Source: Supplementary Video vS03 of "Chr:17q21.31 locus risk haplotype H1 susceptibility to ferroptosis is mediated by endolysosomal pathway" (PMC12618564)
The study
The authors differentiate human iPSC-derived neural progenitors into neurons by NGN2 induction. The lines come from healthy donors carrying the H1 or H2 haplotype of the chr:17q21.31 (MAPT) locus. They compare neurons grown with antioxidants (plusAO) or without them for weeks, a model of mild chronic oxidative stress.

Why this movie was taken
It is one of a set of four covering each haplotype with and without antioxidants. This one shows live neurons of the H2 line uilk, kept with antioxidants, at day 8 of differentiation. There is a single panel in greyscale: calcein-AM, a live-cell dye used here to show neuronal cell bodies and axons. Spinning disk confocal (Yokogawa CV7000), one frame every 20 min for 5 h, 16 frames. The printed clock runs 00:00 to 05:00 and is labelled 'min', but the paper's timing indicates hours:minutes. Scale bar 100 pixels; no micrometre scale is given.

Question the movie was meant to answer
What, if anything, changes in the shape of the axons and cell bodies of these neurons over 5 h?

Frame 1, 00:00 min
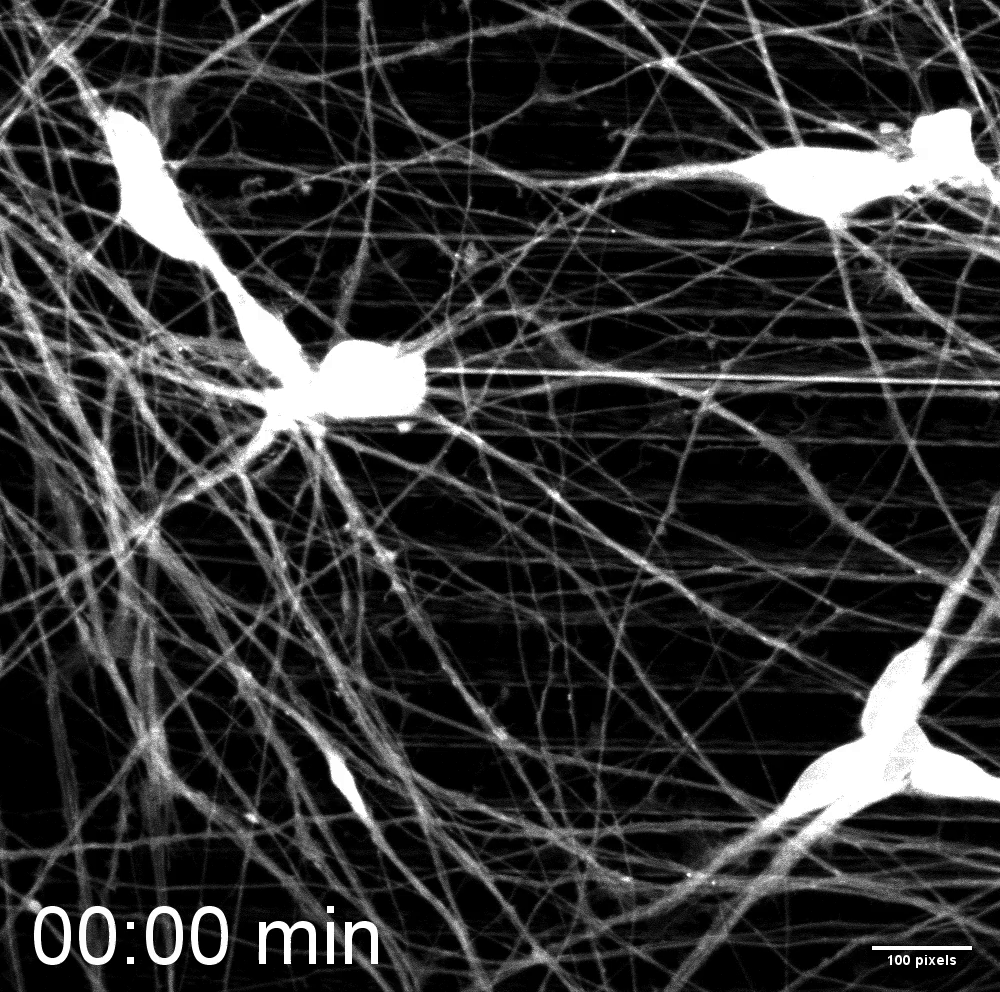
These human neurons, driven out of the progenitor state by NGN2, are a week into wiring themselves together. Their cell bodies supply membrane and protein to long neurites, where microtubules, stabilised in axons by tau (the MAPT product), keep the shafts smooth and carry motor-driven cargo. Living cells' esterases convert calcein-AM into a fluorescent dye that intact membranes retain, so the signal reports viability and outlines cytoplasm, but cannot separate axons from dendrites or show tau. The experiment asks whether H2 neurons protected by antioxidants hold their shape over 5 h. In other neurons, oxidative damage and failing transport or calcium control can make axons bead, swell or fragment.

At the start the culture looks alive and well connected. Smooth, tapering somata retain dye and sit in small groups joined by thick processes, while neurites cross the open ground singly or bundle together, mostly continuous. Some run nearly straight between contacts, as if under tension, although the straightest parallel lines beside the rounded soma lie in a streaky haze and are probably an imaging effect. A few fine processes carry small varicosities, one ends in a curl near the elongated soma, and one neurite in the lower bundles has a spindle-shaped swelling. That could be a cargo-filled bulge, an early lesion or a small slender cell body; whether it travels, grows or stays put should help decide. The somata are saturated, so only their outlines are informative.

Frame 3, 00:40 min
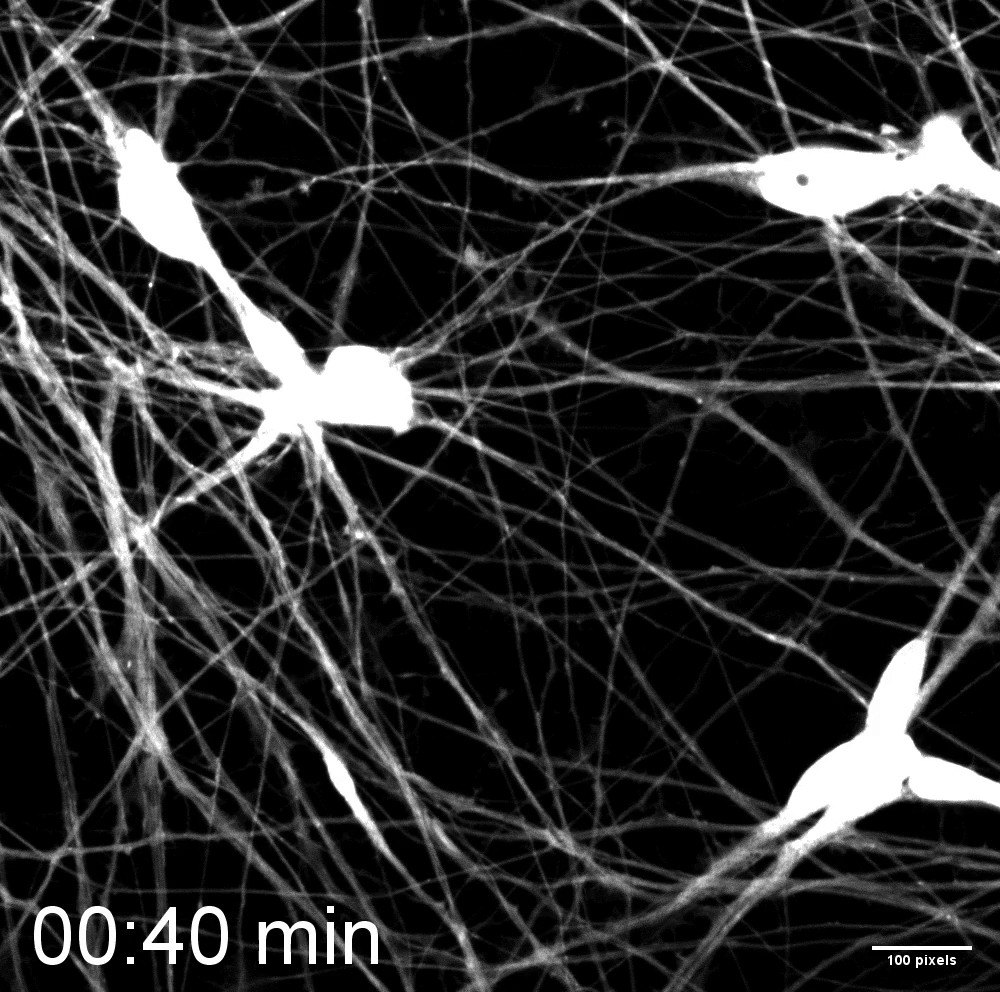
The neurons keep their wiring while remodelling locally. The elongated soma draws in its upper end, becoming shorter and broader as its processes stay attached, and the rounded soma next to it contracts slightly and turns more angular. Actomyosin tension in the cell cortex, balanced against pull from anchored neurites, probably drives this. The curled process beside the elongated soma shrinks to a small tuft, as expected of a motile tip exploring and withdrawing.

In the upper pair, the partner's rounded dome sinks to roughly half its visible area, another soma drawing in cytoplasm. In the large soma a round dye-excluding spot appears by 00:20 and is larger at 00:40. It could be a fluid-filled vacuole formed by endocytosis or endolysosomal swelling, but saturation hides its origin. The cell still retains calcein, so its membrane is not broadly leaking.

The spindle-shaped swelling stays almost in place, which argues against fast-moving cargo. Shafts remain largely continuous.

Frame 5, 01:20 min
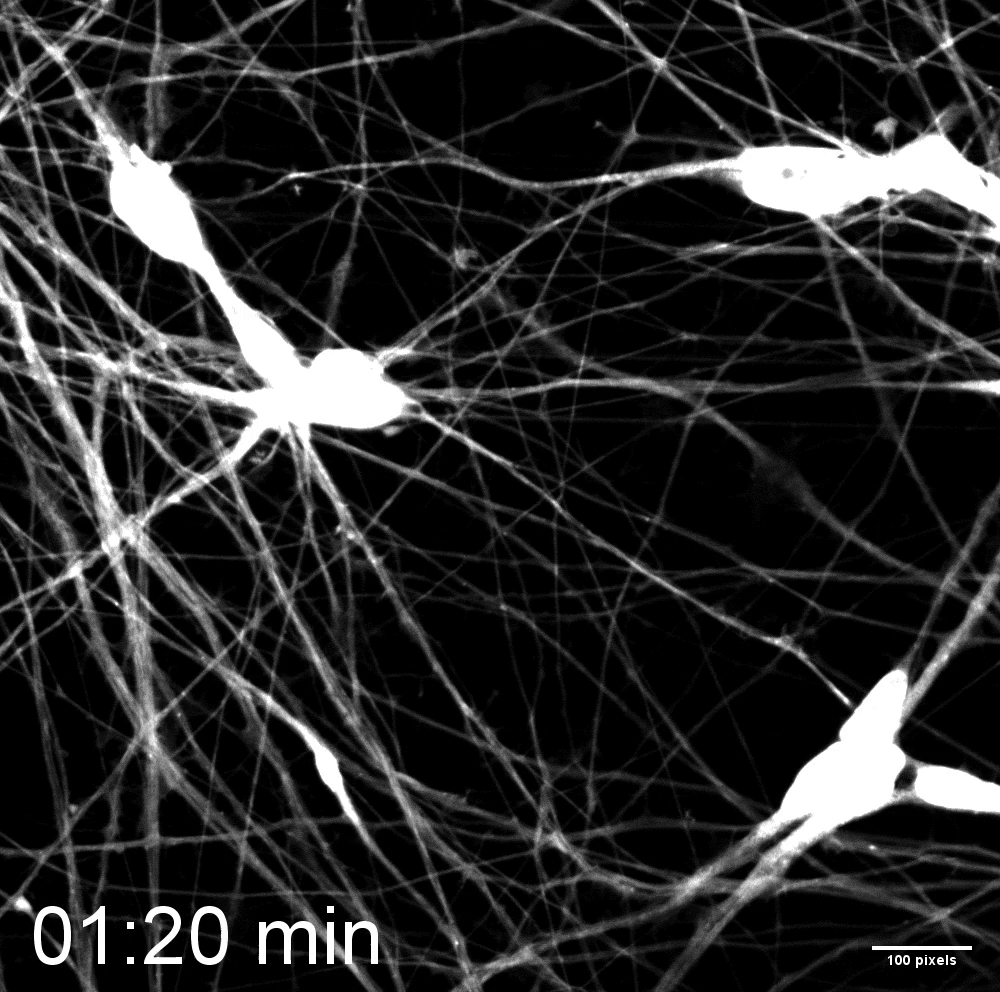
The neurons are adjusting the shape of their cell bodies while the neurite network holds. In the lower group, the uppermost soma shortens steadily toward its neighbours, and the neighbour to its side pulls away, so the small gap between them widens but is still crossed by a thin bridge. Cortical actomyosin contraction, with adhesions giving way locally, would explain this at tens of minutes; early cell migration along neurites is another possibility. The elongated soma keeps drawing in its upper end, leaving small stubs, and the rounded soma, blocky earlier, now tapers into an outgoing neurite, as if pulled by it. The partner in the upper pair flattens further as its dome halves again.

The dye-excluding spot in the large soma turns paler instead of growing, so it was probably a transient vacuole that is shrinking or moving out of focus, not progressive damage. The spindle swelling fattens slightly and its widest part creeps up the neurite by little more than a tenth of the scale bar beyond field drift, while its trailing end barely moves. That looks more like cytoplasm shifting inside it than travel. Its neurite remains continuous on both sides, and there is no widespread beading or fragmentation.

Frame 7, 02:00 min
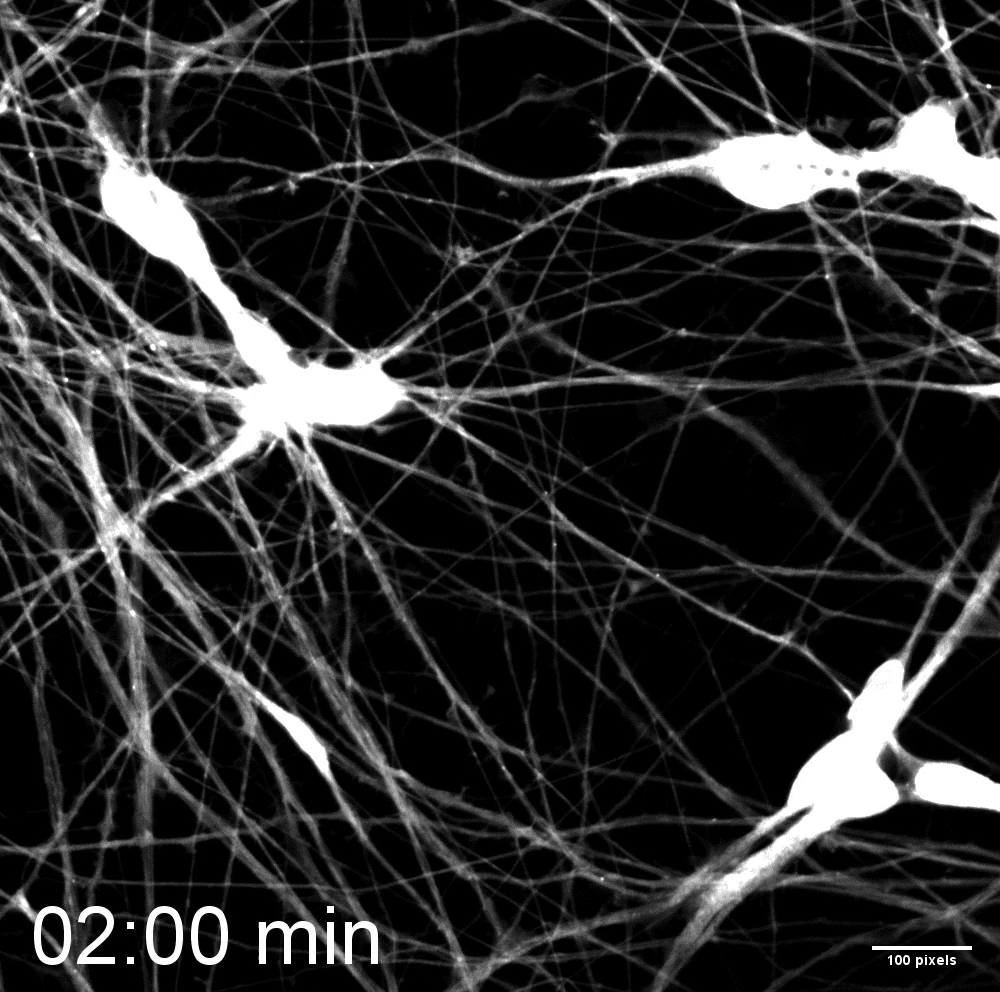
The neurons redistribute their cell bodies while staying connected. In the upper pair, the large soma draws away from its partner, leaving a narrow bridge with open gaps alongside, and the partner, flattened earlier, pushes its blunt lobe back up to nearly its first height. Contractile tension or slow migration could do this. By 02:00 a row of small dye-excluding spots lines the large soma's bridge side, while the original spot stays pale. They could be vacuoles or gaps opening in thinning cytoplasm; dye retention argues against membrane rupture.

The rounded soma progressively loses its dome and flattens, with arched edges strung between its processes, as expected of a cell under tension. In the lower group, the gap widens further but thin strands still span it.

The spindle swelling now moves as a whole. Mainly after 01:40, its trailing end and its widest part both advance up the neurite by about a third of a scale bar, well beyond field drift. This favours a slowly moving bulge or small cell body over a fixed lesion. A fainter, fringed bulge on another neurite spreads into a longer, smoother thickening, perhaps a redistribution of cytoplasm. I see no widespread fragmentation.

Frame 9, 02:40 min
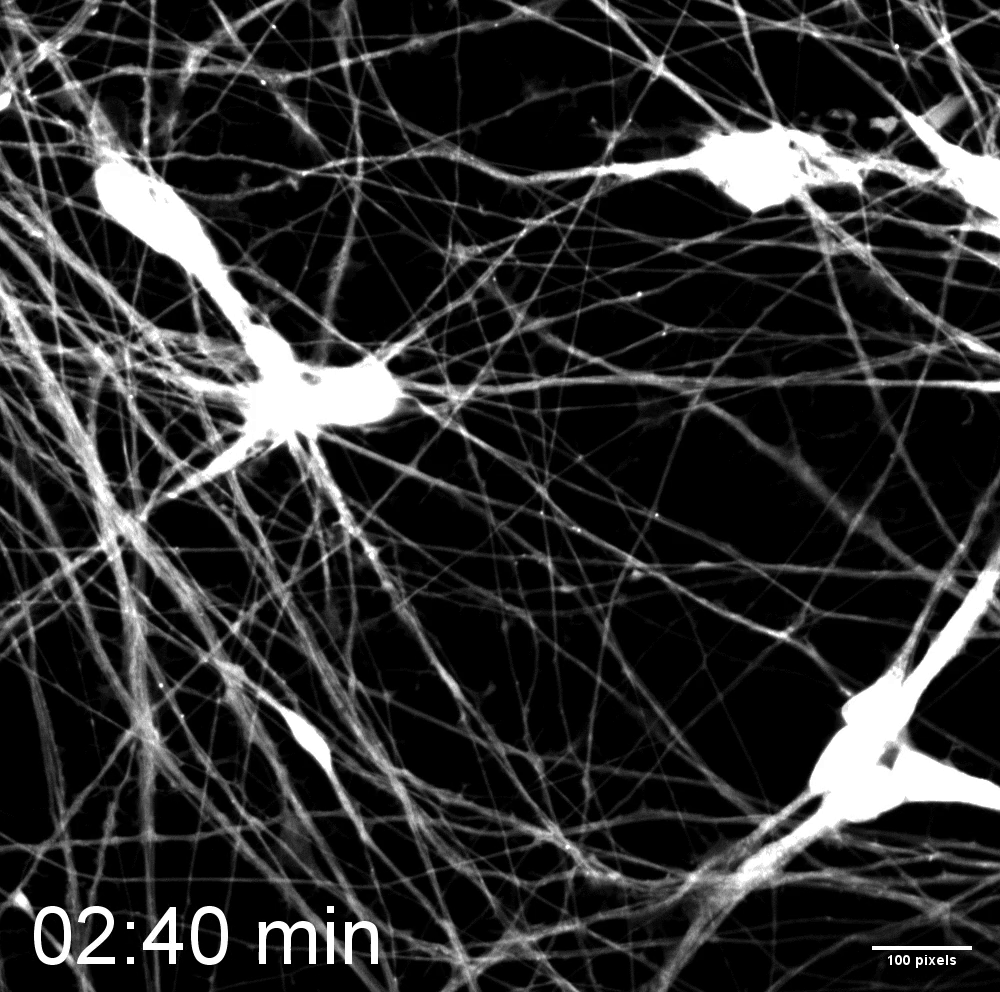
The neurons' cell bodies now part in one place and rejoin in another. In the lower group, the widening gap reverses by 02:20: the side neighbour meets the main soma along a broad front, leaving a small window, and the main soma shifts toward it. The uppermost soma loses its upright lobe, and the thick outgoing process fills and widens. Cytoplasm flowing in, or a cell body sliding along it, could explain that. So the separation was reversible, as in cells migrating and tugging on shared neurites.

In the upper pair, the partner's blunt lobe is gone between 02:20 and 02:40, leaving a slender process and a dim patch near its former tip; the small scraps above the bridge were already there before the lobe withdrew, so they are not its debris. The large soma turns angular, and its spotted bridge side becomes a frayed lattice, favouring gaps in thinning cytoplasm over vacuoles. Retained calcein argues against lysis, though early local damage remains possible.

The spindle swelling shortens and pauses, its trailing end holding its place on the neurite, which weakens the case for steady travel. Most shafts remain continuous.

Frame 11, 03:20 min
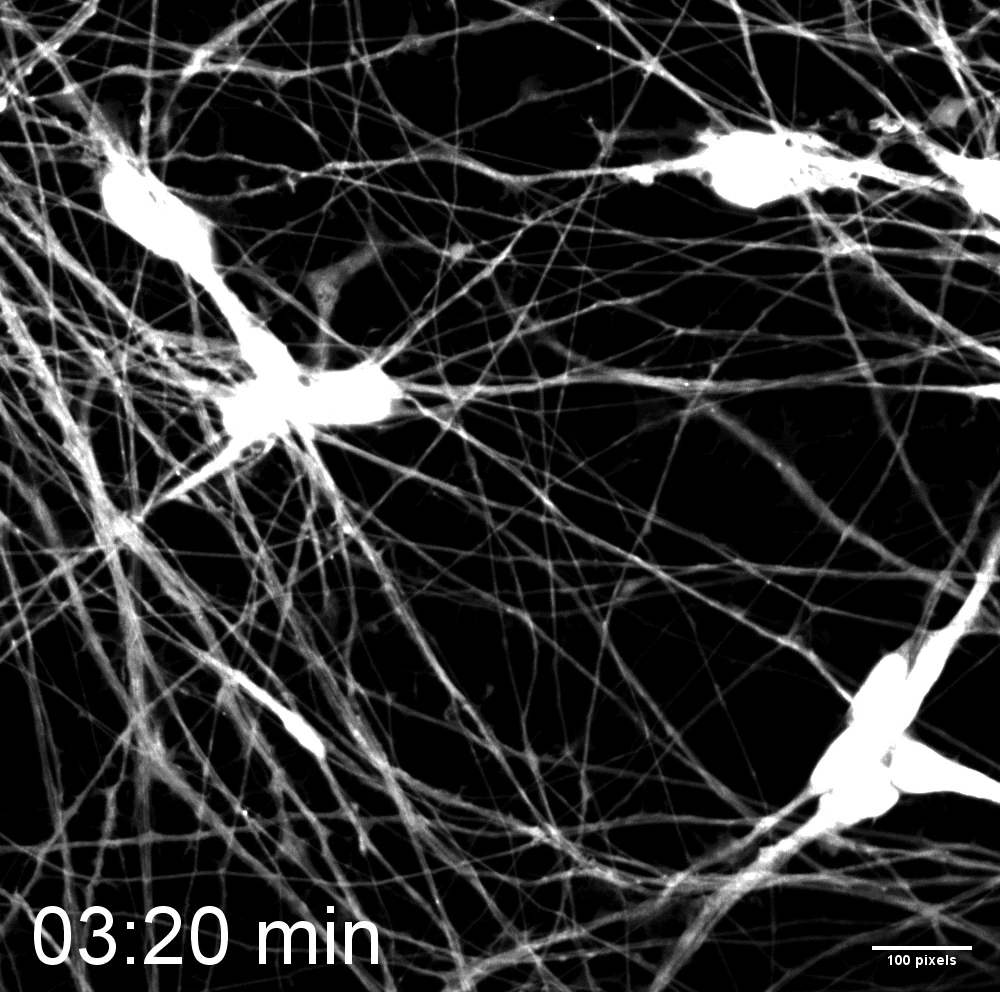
The neurons again reverse some of their shape changes. In the lower group, the uppermost soma pushes its upright lobe back out by 03:00 and lengthens it by 03:20. The thick process beside it thins at its far end while its wide part moves toward the group, so cytoplasm or a sliding cell body is probably returning. The remaining window between the somata narrows.

The rounded soma's cluster gains a lobe on the side opposite its lost dome, at the base of the spear-like process. It fills the angle between two neurites, as if cytoplasm or a neighbouring cell body were being drawn through the junction.

Above the rounded soma, a dim neurite spreads into a small triangle by 03:00, then a branched, veil-like expansion. This resembles a growth cone or an actin-driven wave along the shaft, though a thin cell coming into focus is possible.

The spindle swelling stretches up its neurite and its trailing end follows, so travel resumes after the pause. This favours a small motile cell or cytoplasmic bulge over a static lesion.

The upper pair's frayed bridge holds, arguing against progressive breakdown. On the large soma's opposite side, a swelling grows on the outgoing process and a new round, dye-poor body, probably a vacuole, sits at its base from 03:00. Most shafts stay continuous.

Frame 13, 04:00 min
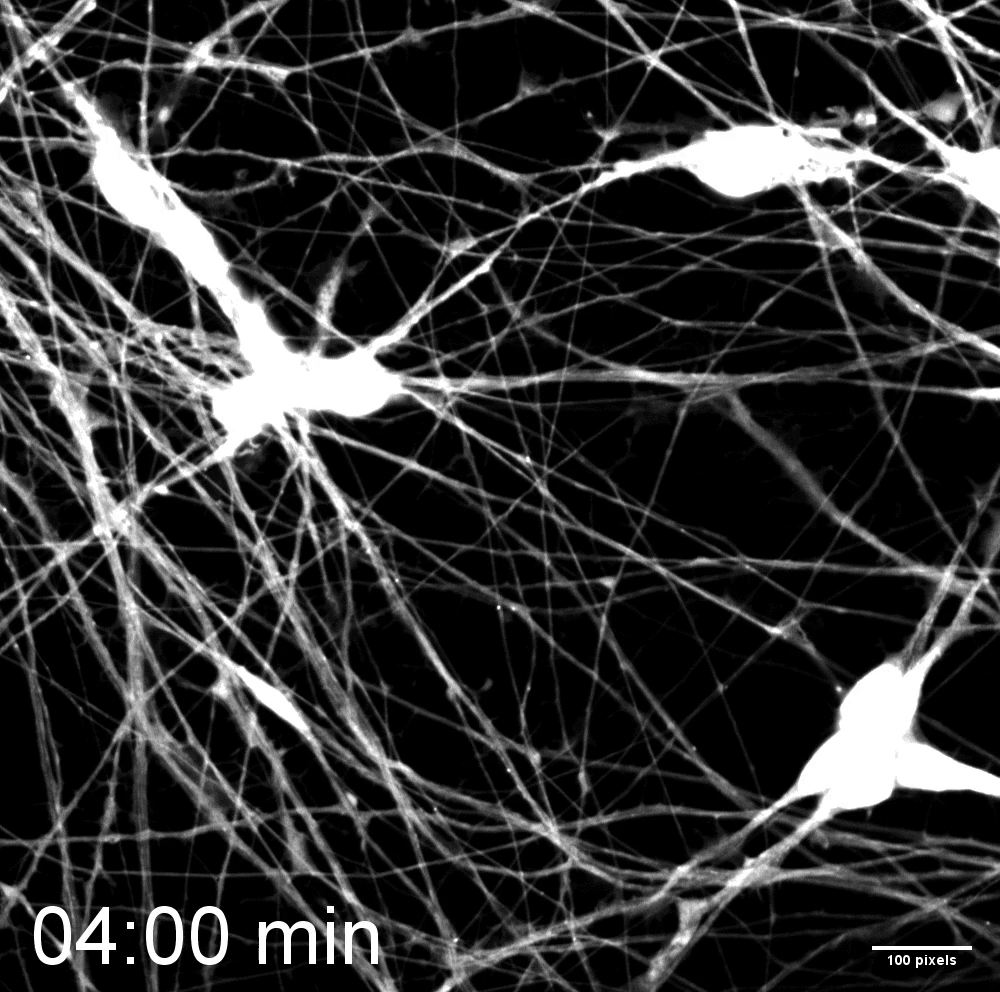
The neurons now pull cytoplasm together and shift tension between neurites. In the lower group, the window between the somata closes by 04:00 as the thick side process drains to thin strands and the lobe shortens, which fits the earlier idea that its contents return to a compacting cluster. On the group's opposite process, a bulge stands clear of the somata at 03:40 and is dimmer by 04:00, so some cytoplasm probably moved outward too. The elongated soma stretches along the process joining it to the rounded soma, filling the narrow neck, probably by cytoplasmic flow or sliding of the cell body. The rounded cluster's new lobe is fullest at 03:40, while the spear-like process at its base thins to a strand carrying a small bead.

The large soma's main process swings onto the diagonal neurite leading to the rounded soma, which turns from thin to thick along its whole length; the horizontal neurite stays as a thinner branch. The small swelling merges into this shaft, suggesting adhesion, zippering or changed pull, and arguing against a persistent lesion.

The veil-like expansion narrows and retracts with a frayed tip, favouring a motile growth cone-like structure. The spindle swelling advances by another fifth of a scale bar or more. Widespread beading is still absent.

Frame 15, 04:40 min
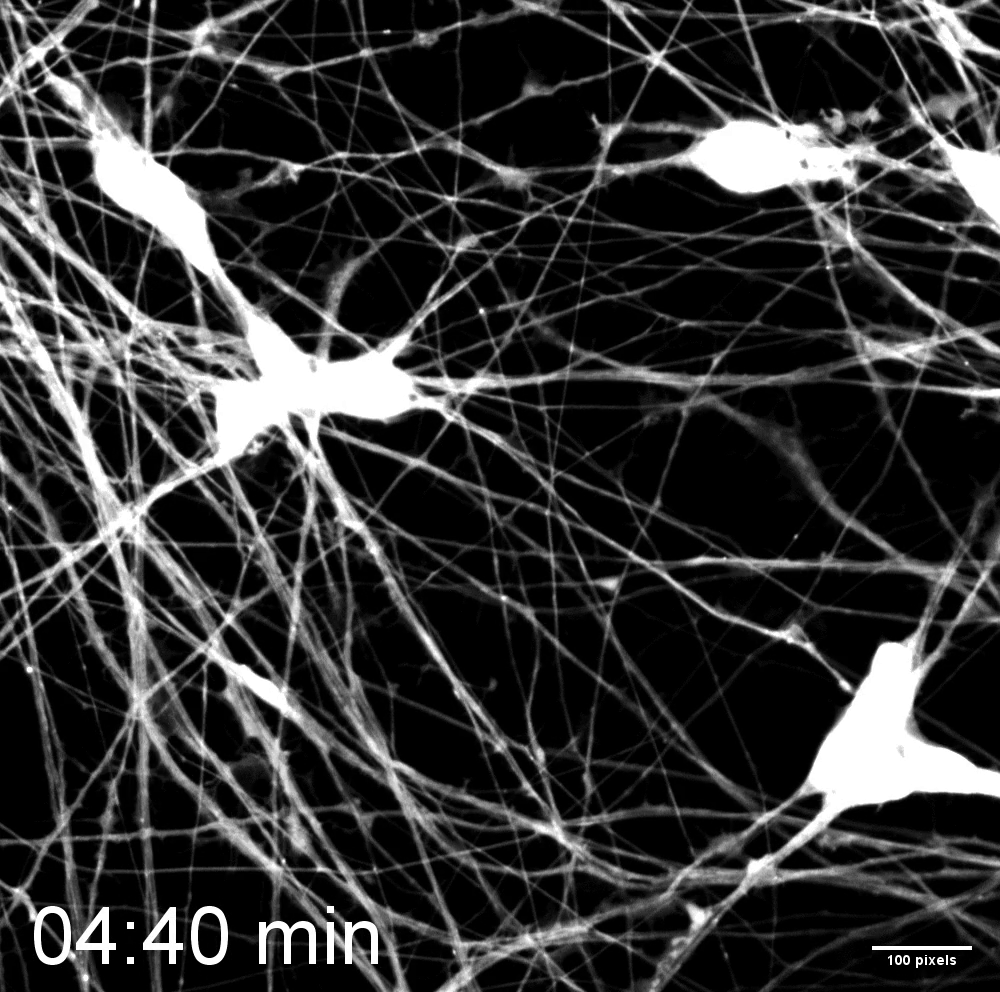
The neurons undo much of their recent pulling together. The elongated soma, stretched along the neck to the rounded soma, recoils by 04:20 into a compact spindle, leaving a narrow neck and a wedge of cytoplasm on the rounded soma's side. Cortical contraction could divide the cytoplasm this way.

The large soma's thick diagonal link to the rounded soma empties. It thins first next to the large soma by 04:20, and by 04:40 only a stub stays thick at the rounded soma, while a thin shaft still follows the old path and the large soma's process runs horizontally again. So cytoplasm, or a zippered partner, probably withdrew from a neurite that itself stayed in place, with no visible break. In other neurons, axon shafts zip and unzip as adhesion competes with tension (PMC5478281).

The spear-like process refills and its bead disappears, arguing against permanent damage. The lower group pushes up a narrower lobe, and two swellings now stand out on its descending process. On the dim neurite between the groups, a veil-like triangle spreads by 04:20 and becomes a bulge, probably another actin-driven wave; a frayed, growth cone-like expansion also appears on a neurite below the upper pair by 04:40. The spindle swelling advances again by about a fifth of a scale bar, and most shafts stay continuous.

